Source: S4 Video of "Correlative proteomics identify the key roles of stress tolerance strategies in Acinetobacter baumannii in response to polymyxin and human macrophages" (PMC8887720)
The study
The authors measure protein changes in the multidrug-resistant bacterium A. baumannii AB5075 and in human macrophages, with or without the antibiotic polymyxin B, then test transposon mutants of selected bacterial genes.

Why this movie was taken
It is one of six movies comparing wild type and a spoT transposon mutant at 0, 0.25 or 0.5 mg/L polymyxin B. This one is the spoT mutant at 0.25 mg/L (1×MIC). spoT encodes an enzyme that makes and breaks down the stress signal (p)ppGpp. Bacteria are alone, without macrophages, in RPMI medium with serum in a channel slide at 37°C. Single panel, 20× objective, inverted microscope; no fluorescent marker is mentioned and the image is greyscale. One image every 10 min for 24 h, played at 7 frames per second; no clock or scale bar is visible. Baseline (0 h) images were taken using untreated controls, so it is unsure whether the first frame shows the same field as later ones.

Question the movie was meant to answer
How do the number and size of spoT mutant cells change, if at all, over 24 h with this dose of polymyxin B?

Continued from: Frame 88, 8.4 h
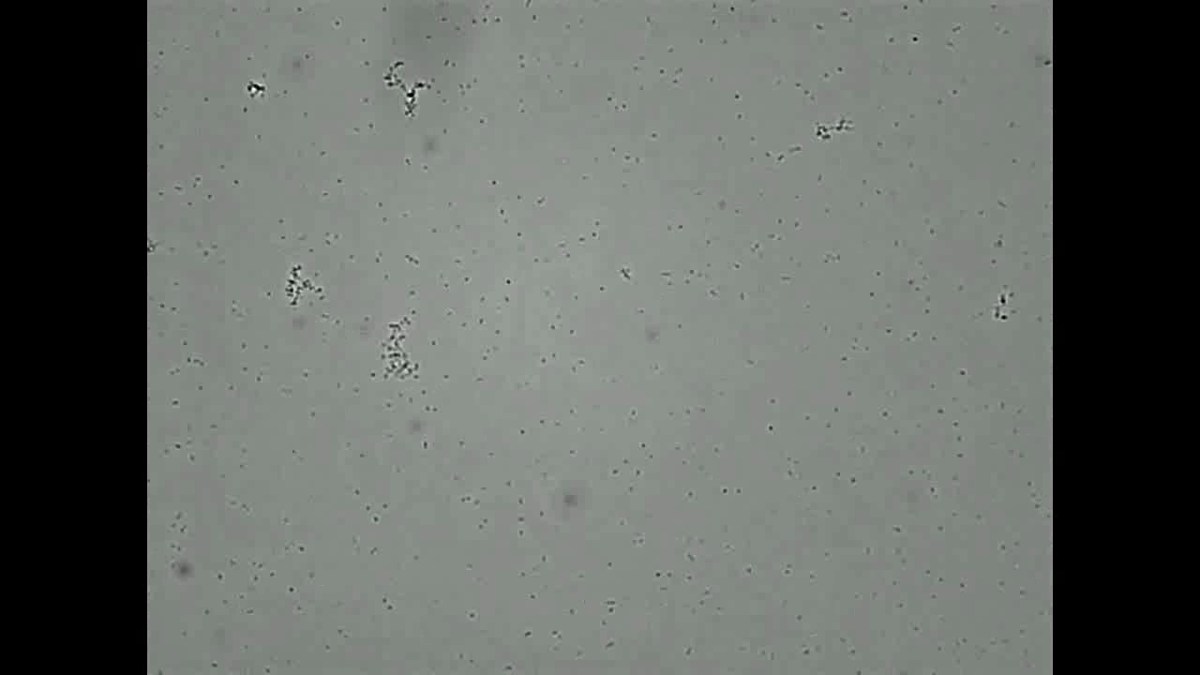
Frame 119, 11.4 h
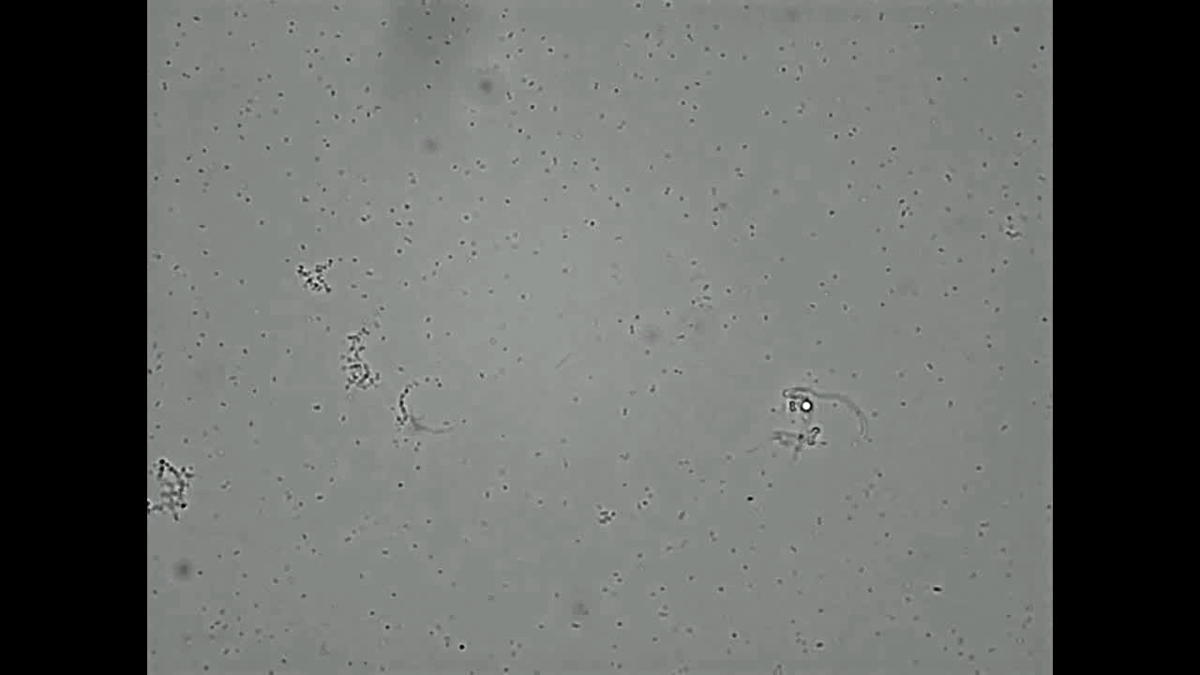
The spoT mutant is still held near its starting density. Three hours at one doubling per hour would give eight times as many cells, yet the short singles and pairs are at most slightly denser, and the two clumps that stayed in view show no obvious gain. Long arrest or non-lytic killing by polymyxin still fits best. Single cells look a little larger and rounder, but focus could explain this.

The A-shaped clump behaves like a flag on a tether. By about 9 h it has turned over and swung some ten cell lengths toward its other side, and at the end it is turning back. Loose material drifts the same way as the swing until about 11 h and then reverses, so the clump probably pivots on a few surface contacts as the fluid changes direction. The larger clump also swings and tilts. Both keep their cells, so cells cohere more firmly than they hold the surface.

Smooth, flexible threads drifted in, some attached to a bright round body larger than the bacteria. They could be filamentous cells with a swollen, wall-damaged form, or fibres and a droplet. A beaded chain and a separate smooth thread have travelled side by side since about 9.3 h and now overlap to form one C; none was seen elongating.

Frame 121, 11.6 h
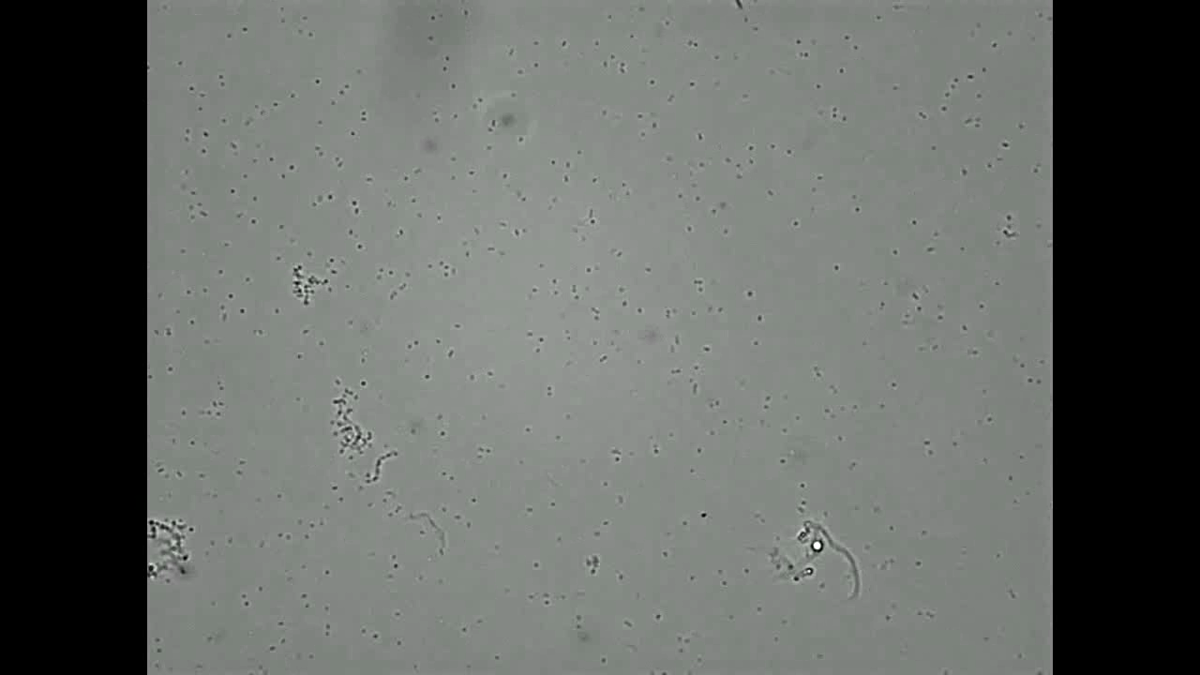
The spoT mutant still shows no net growth or cell loss: short singles and pairs persist at about the same density and size, and no clump clearly gains cells. Ten minutes is too brief to say more about division.

The clearest change is mechanical. The beaded chain and the smooth thread that overlapped as a C lie apart again, each carried a different distance. Since they were already separate objects earlier, the C was a passing contact or overlap, and not one continuous filamentous cell. The chain could be unseparated daughters or adhering cells.

The bright round body and its long thread moved together while the thread changed its curve, so they are probably joined and the thread is flexible; whether either is bacterial remains open. Loose clumps moved by different amounts, while the anchored clump swung back to the place and A-shaped arrangement it had at 8.4 h. Its cells have kept their neighbours through a full reversal, which supports firm cohesion on a surface tether in unevenly moving fluid.

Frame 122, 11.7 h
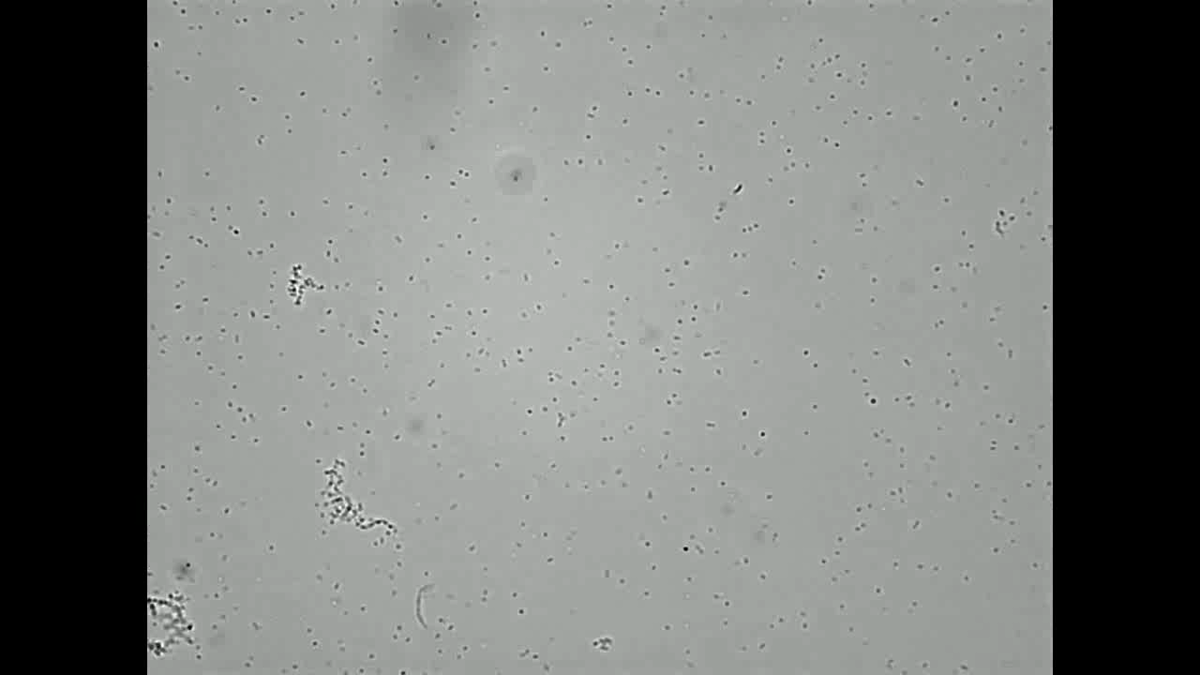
The spoT mutant still shows no net growth or killing. Short singles and pairs remain at about the same density, and the A-shaped anchored clump keeps its arrangement with no obvious gain in cells. Their sharper outlines accompany brighter illumination, so I do not read them as a change in envelope or size.

What changed is how the cells are grouped. The beaded chain has turned and now appears continuous with the lower end of the neighbouring loose clump, probably through a chance collision and adhesion, though overlap at different depths could look the same. If they have joined, this shows how aggregates can enlarge here without division.

The A-shaped clump stayed in place while the other large clumps and the smooth thread travelled the same way by similar distances, which strengthens the case that it is stuck to the surface. The bright round body and its thread are gone from view. They were probably carried out by faster fluid or left the focal plane, so this is not evidence of lysis.

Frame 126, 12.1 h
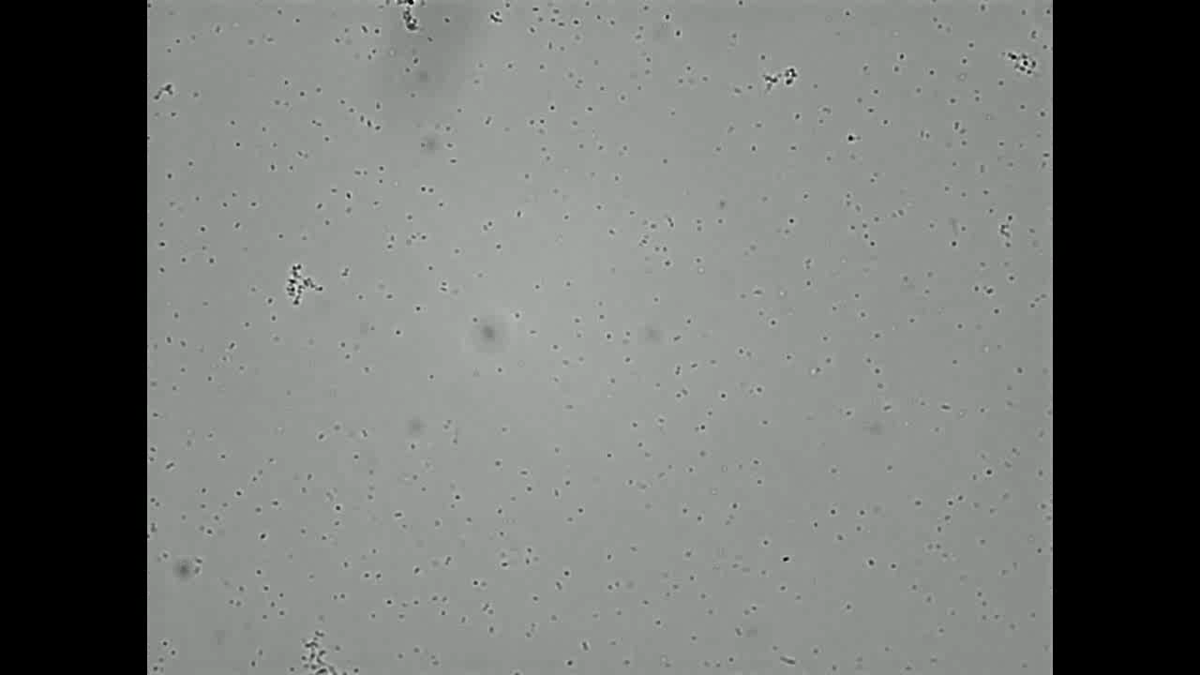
The spoT mutant is still neither multiplying nor visibly losing cells. Short singles and pairs remain at about the same density, and the A-shaped anchored clump keeps the same arrangement with no obvious added cells. This interval is too short to rule out slow division, but it extends the long standstill expected if polymyxin has arrested the cells or killed them without lysis.

Fluid drift is reshuffling the loose population around this anchored clump. The large loose clump moves steadily away until the edge of the view cuts it off, and the smooth thread and corner clump have left. Meanwhile at least four clumps have entered from the opposite side, so their appearance is arrival, not local growth. A small clump on the far side barely moves, and is probably also stuck to the surface.

The beaded chain travelled with the large loose clump while they were both in view, so real attachment is now more likely than the overlap at different depths I allowed for.

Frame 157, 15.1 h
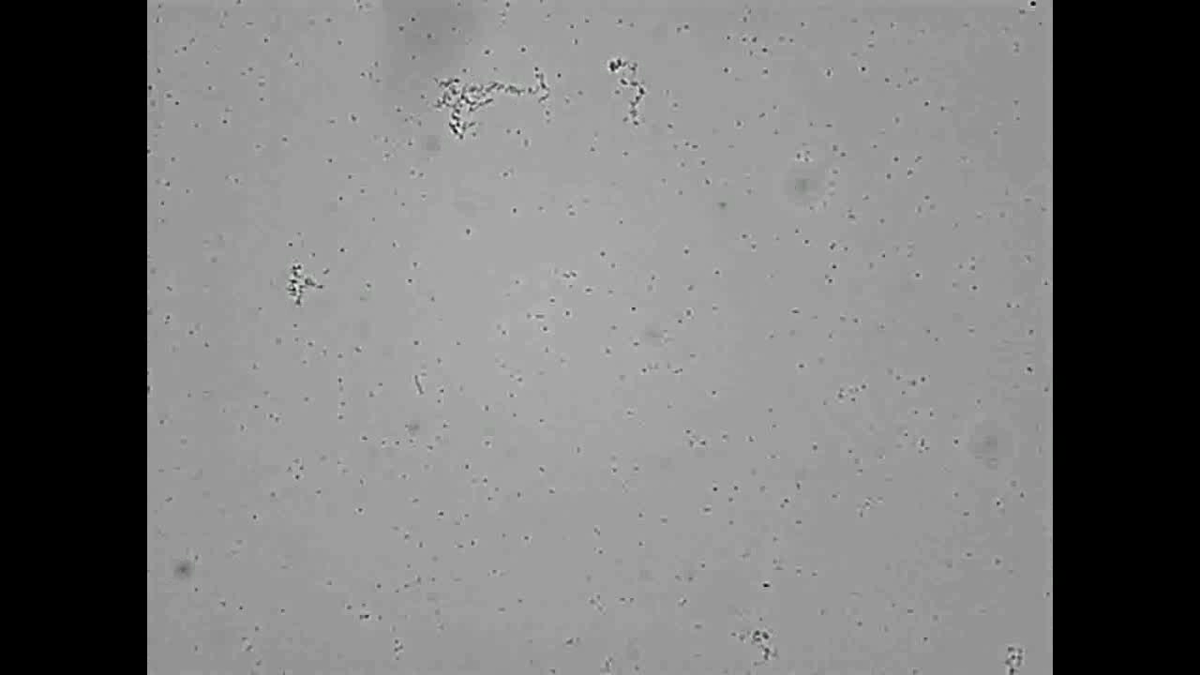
The spoT mutant still shows no net multiplication, and the anchored clump is the strongest evidence: over these three hours it keeps its arrangement with no obvious added cells. Lasting arrest or non-lytic killing by polymyxin still fits. Singles look fainter and somewhat sparser in the changed illumination, so I do not infer lysis.

What progresses is capture of loose aggregates on the surface. A clump drifts past the anchored one and out of view, while another travels the same way, then stops by about 13.9 h. A large branching aggregate and a neighbouring chain arrive by about 12.9 h and also remain, though other material keeps drifting. The large aggregate's arm swings sideways. A small clump then drifts up to it at 14.8–14.9 h, and by 15.1 h the arm carries a new cross-piece at its tip, so it reached farther by catching passing cells and not by division. The far-side clump that seemed stuck at 12.1 h is no longer there, so any attachment was temporary.

A slender rod several cell lengths long appears from about 14.2 h; it could be a filament, an unseparated chain or a fibre, while most cells stay short.

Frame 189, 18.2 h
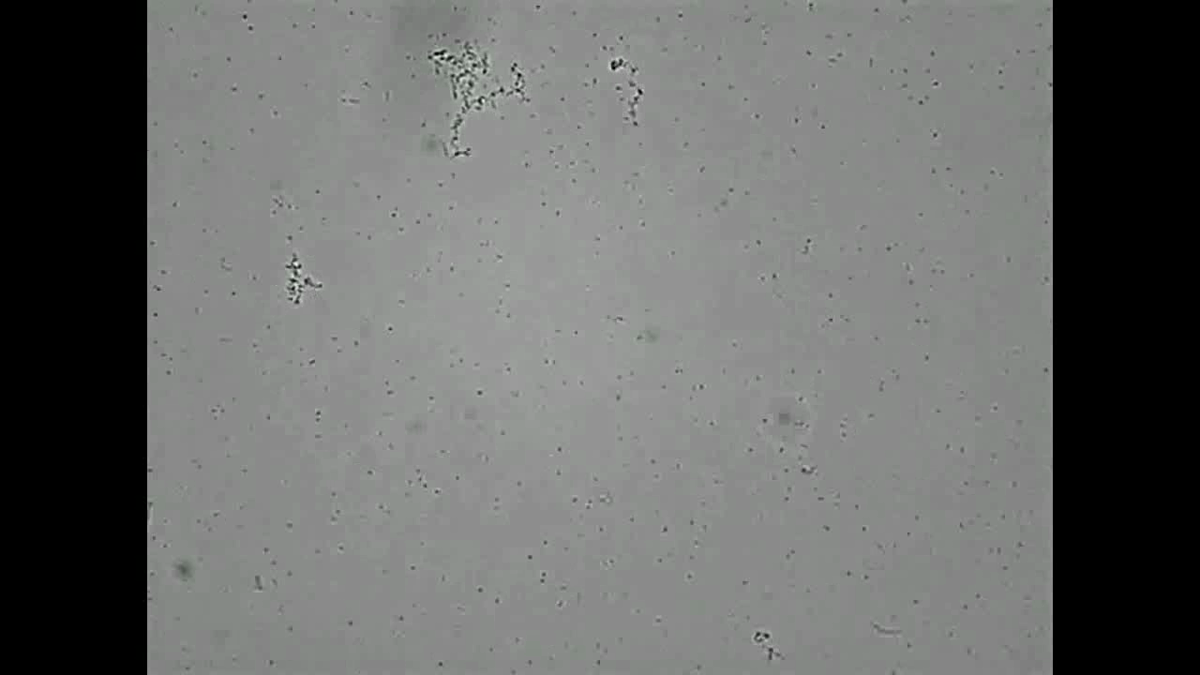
The spoT mutant still shows no net multiplication. The chain beside the large aggregate and the other held clumps keep almost the same positions after three more hours. Short singles and pairs vary in number and contrast without a sustained rise or loss, which fits lasting arrest or non-lytic killing by polymyxin, although balanced death and division remain possible among the loose cells.

The large aggregate enlarges by capture. Its long side arm swings down, then an elongated clump drifts toward it at about 15.9 h and is attached as a second branch by 16.1 h. Another small clump approaches at 16.9–17.2 h and joins that branch by 17.4 h. The anchored A-shaped clump does the same on a smaller scale: a short chain nears its tip at 17.6–17.9 h, and by 18.1 h that tip is longer. Each gain follows an arrival within ten to twenty minutes, so collision and adhesion explain the added cells and division is not needed.

Several slender, straight or curved threads pass through after about 16.6 h. They recur more often than before, but they arrive by drift and none was seen elongating, so filamentation remains unproven.

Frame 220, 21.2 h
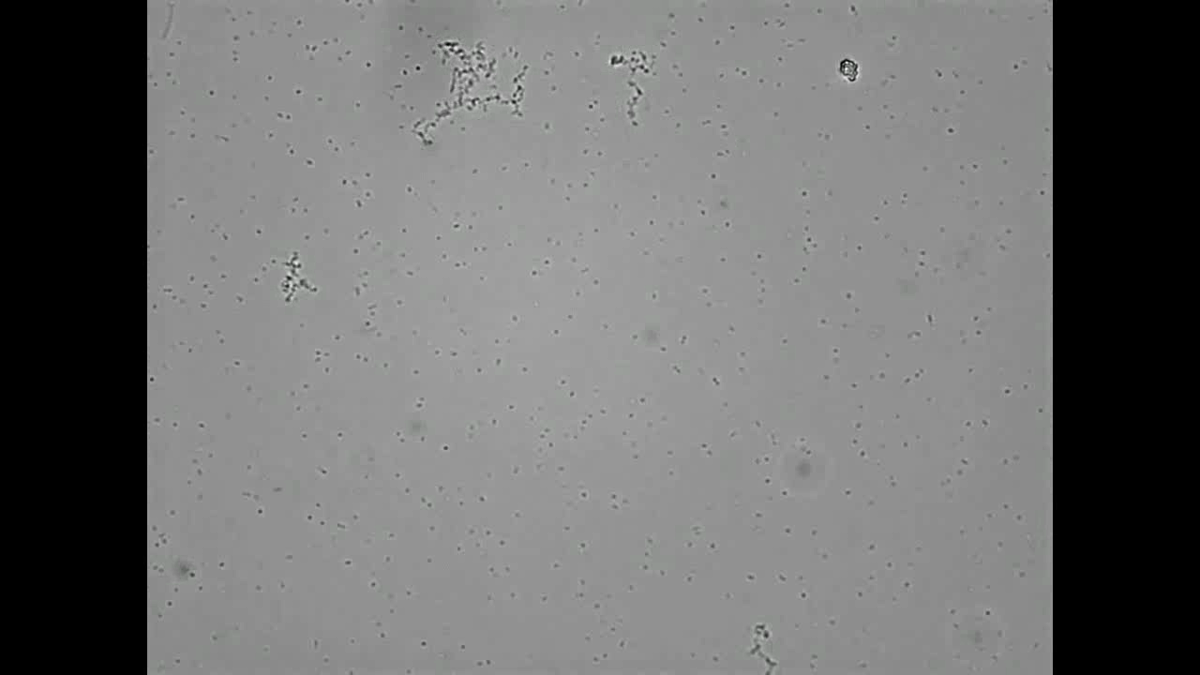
The spoT mutant still shows no net multiplication at 21 h, three hours after the last note. Short singles and pairs look sharper and perhaps slightly more numerous, but their visibility rose and fell with focus and illumination, so I do not read regrowth. Lasting arrest or non-lytic killing by polymyxin still fits best, with no sign that resistant cells have taken over.

The four held clumps stay in place while loose material drifts. The neighbouring chain, stable until then, catches a passing cluster: a knot of a few cells appears just above it at about 18.4 h, is attached to its upper end by 18.6 h, and has settled sideways into a T by about 19 h. The large aggregate's lower arm swings outward by about 19.2 h and then largely stays there, while its main mass looks more open, with no comparable arrival. Flexing explains that change better than growth.

A compact, bright-rimmed granular body drifts in by 20.5 h. It could be tightly packed bacteria or serum debris. Threads still come and go, so they give no new evidence of filamentation.

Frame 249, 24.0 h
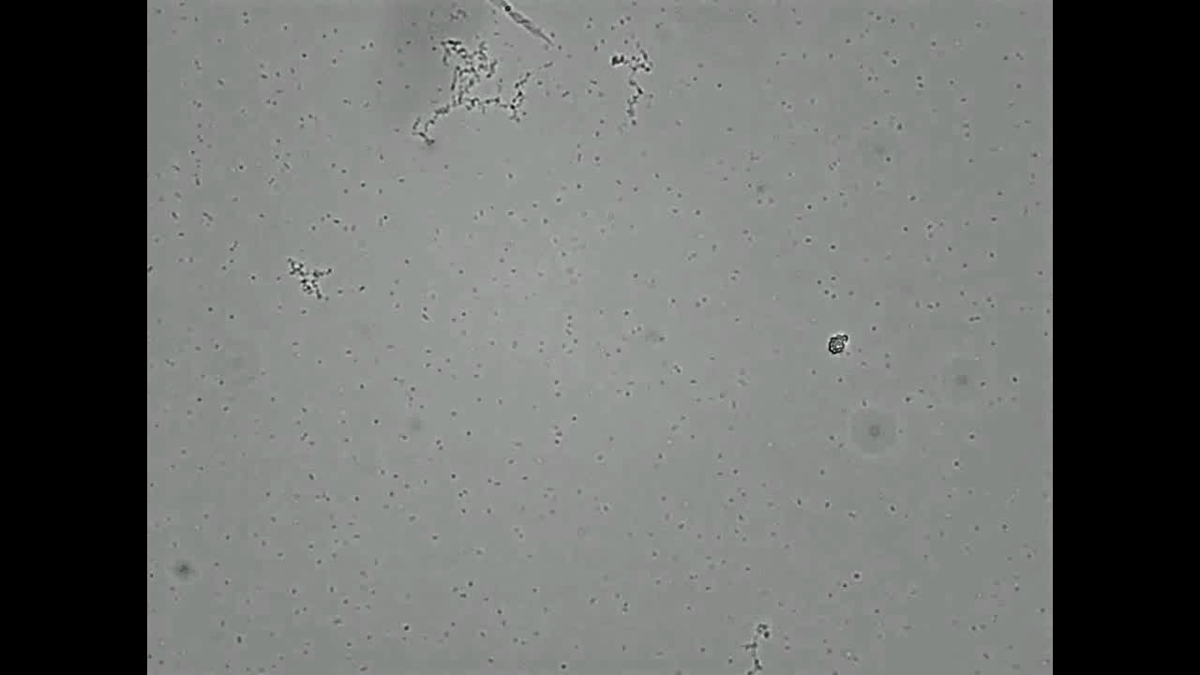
At the end of 24 h, the spoT mutant has neither multiplied visibly nor enlarged: short singles and pairs remain at about their starting density, with no regrowth, and their apparent length is unchanged. The four held clumps show no obvious added cells since 21.2 h. Polymyxin is needed for this standstill, because the untreated mutant crowds its field within a few hours in the same medium. The mutation matters too: wild-type cells at this dose also stall at first, but their field fills from about 8.6 h. Whether the mutant cells are arrested or dead remains open, and only regrowth in drug-free medium would tell.

Adhesion holds while the aggregates flex. The clump well away from the large aggregate turns by 22.2 h and then keeps its new orientation, as if pivoting on a few contacts, and the most distant clump's tail swings repeatedly.

The granular body tumbles along unevenly at constant size, probably rolling near the surface. A spindle far too broad and long for a typical single bacterium appears beside the large aggregate only at the end, probably a fibre or debris, so filamentation remains unproven.

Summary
*A. baumannii* grows by elongating and dividing across its middle. Polymyxin B binds lipid A and opens its envelope, while (p)ppGpp, which SpoT breaks down in this species (PMC9974481), slows growth under stress. In this movie the spoT mutant population stands still. About 690 short singles and pairs are present in the first treated frame (about 0.1 h), and similar numbers at 4.1, 12.1 and 24.0 h, without sustained cell loss or regrowth. The untreated mutant in its own movie increases about tenfold in roughly 3 h, so polymyxin is needed for the standstill.

What changes is how the cells are grouped. Small clumps are present by 0.8–1 h. From about 7 h one clump is tethered to the channel surface and swings as the drifting fluid reverses. From about 12.9 h larger branching aggregates also settle, and they enlarge as passing clumps dock: at about 15.1, 16.1 and 17.4 h on the large aggregate, 18.1 h on the first clump and 18.6 h on the chain. Lasting arrest or death without lysis fits best, although balanced death and division among the loose cells remains possible.

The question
Cell number does not change in a sustained way: automated counts are about 690 at 0.1 h, 720 at 1.0 h, 660 at 12.1 h and 730 at 24.0 h, with swings that follow focus. Drift replaces the loose cells, but the held clumps gain cells only after visible arrivals. Wild-type cells at the same dose also stall, then their field fills from about 8.6 h, and at twice the dose they regrow too. The spoT mutant shows no comparable regrowth at either dose, so in these single movies the mutation appears to prevent recovery from polymyxin.

Size shows no measurable change. Median apparent length at 24.0 h is within about 3% of that at 0.1 h, without broad swelling or filamentation, whereas the same measure finds treated wild-type cells shortening by about 18% by 4 h. The mutant cells are near the resolution limit, so slight shrinkage is not excluded. They look smaller because their contrast falls by about half. The baseline field is untreated, and viability cannot be judged.

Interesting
1. Aggregates enlarge by capture while the population stands still (compare 14.9 with 15.1 h, and 15.9 with 16.1 h). Clumps of ten or more also form in the mutant at twice the dose, but I found none in the untreated mutant over its first 1.5 h or in treated wild type before its field fills. Altered surfaces or released DNA could make the cells sticky. I am confident of capture and unsure of the cause. Test: mix two differently labelled populations, with and without drug, serum or DNase.

2. Cells fade without broadening: simple defocus to the same contrast would have enlarged them. They may be losing dense contents through a leaking envelope, though compression or illumination could contribute. Test: membrane-integrity dye and quantitative phase imaging.

3. The mutant fails to regrow where wild type does. Polymyxin raises (p)ppGpp in this species (PMC12742793), so cells that cannot clear it may stay arrested, or may simply die more readily. I am fairly confident of the difference and guessing at the mechanism. Test: measure (p)ppGpp, complement spoT, and wash out the drug before colony counts.

4. Flexible threads recur, but a smooth thread already lies at the edge of the baseline field. If that field was untreated, polymyxin is not needed to produce threads, and serum fibres become likelier than drug-induced filamentous cells. I am moderately confident. Test: membrane and DNA stains, and cell-free medium.

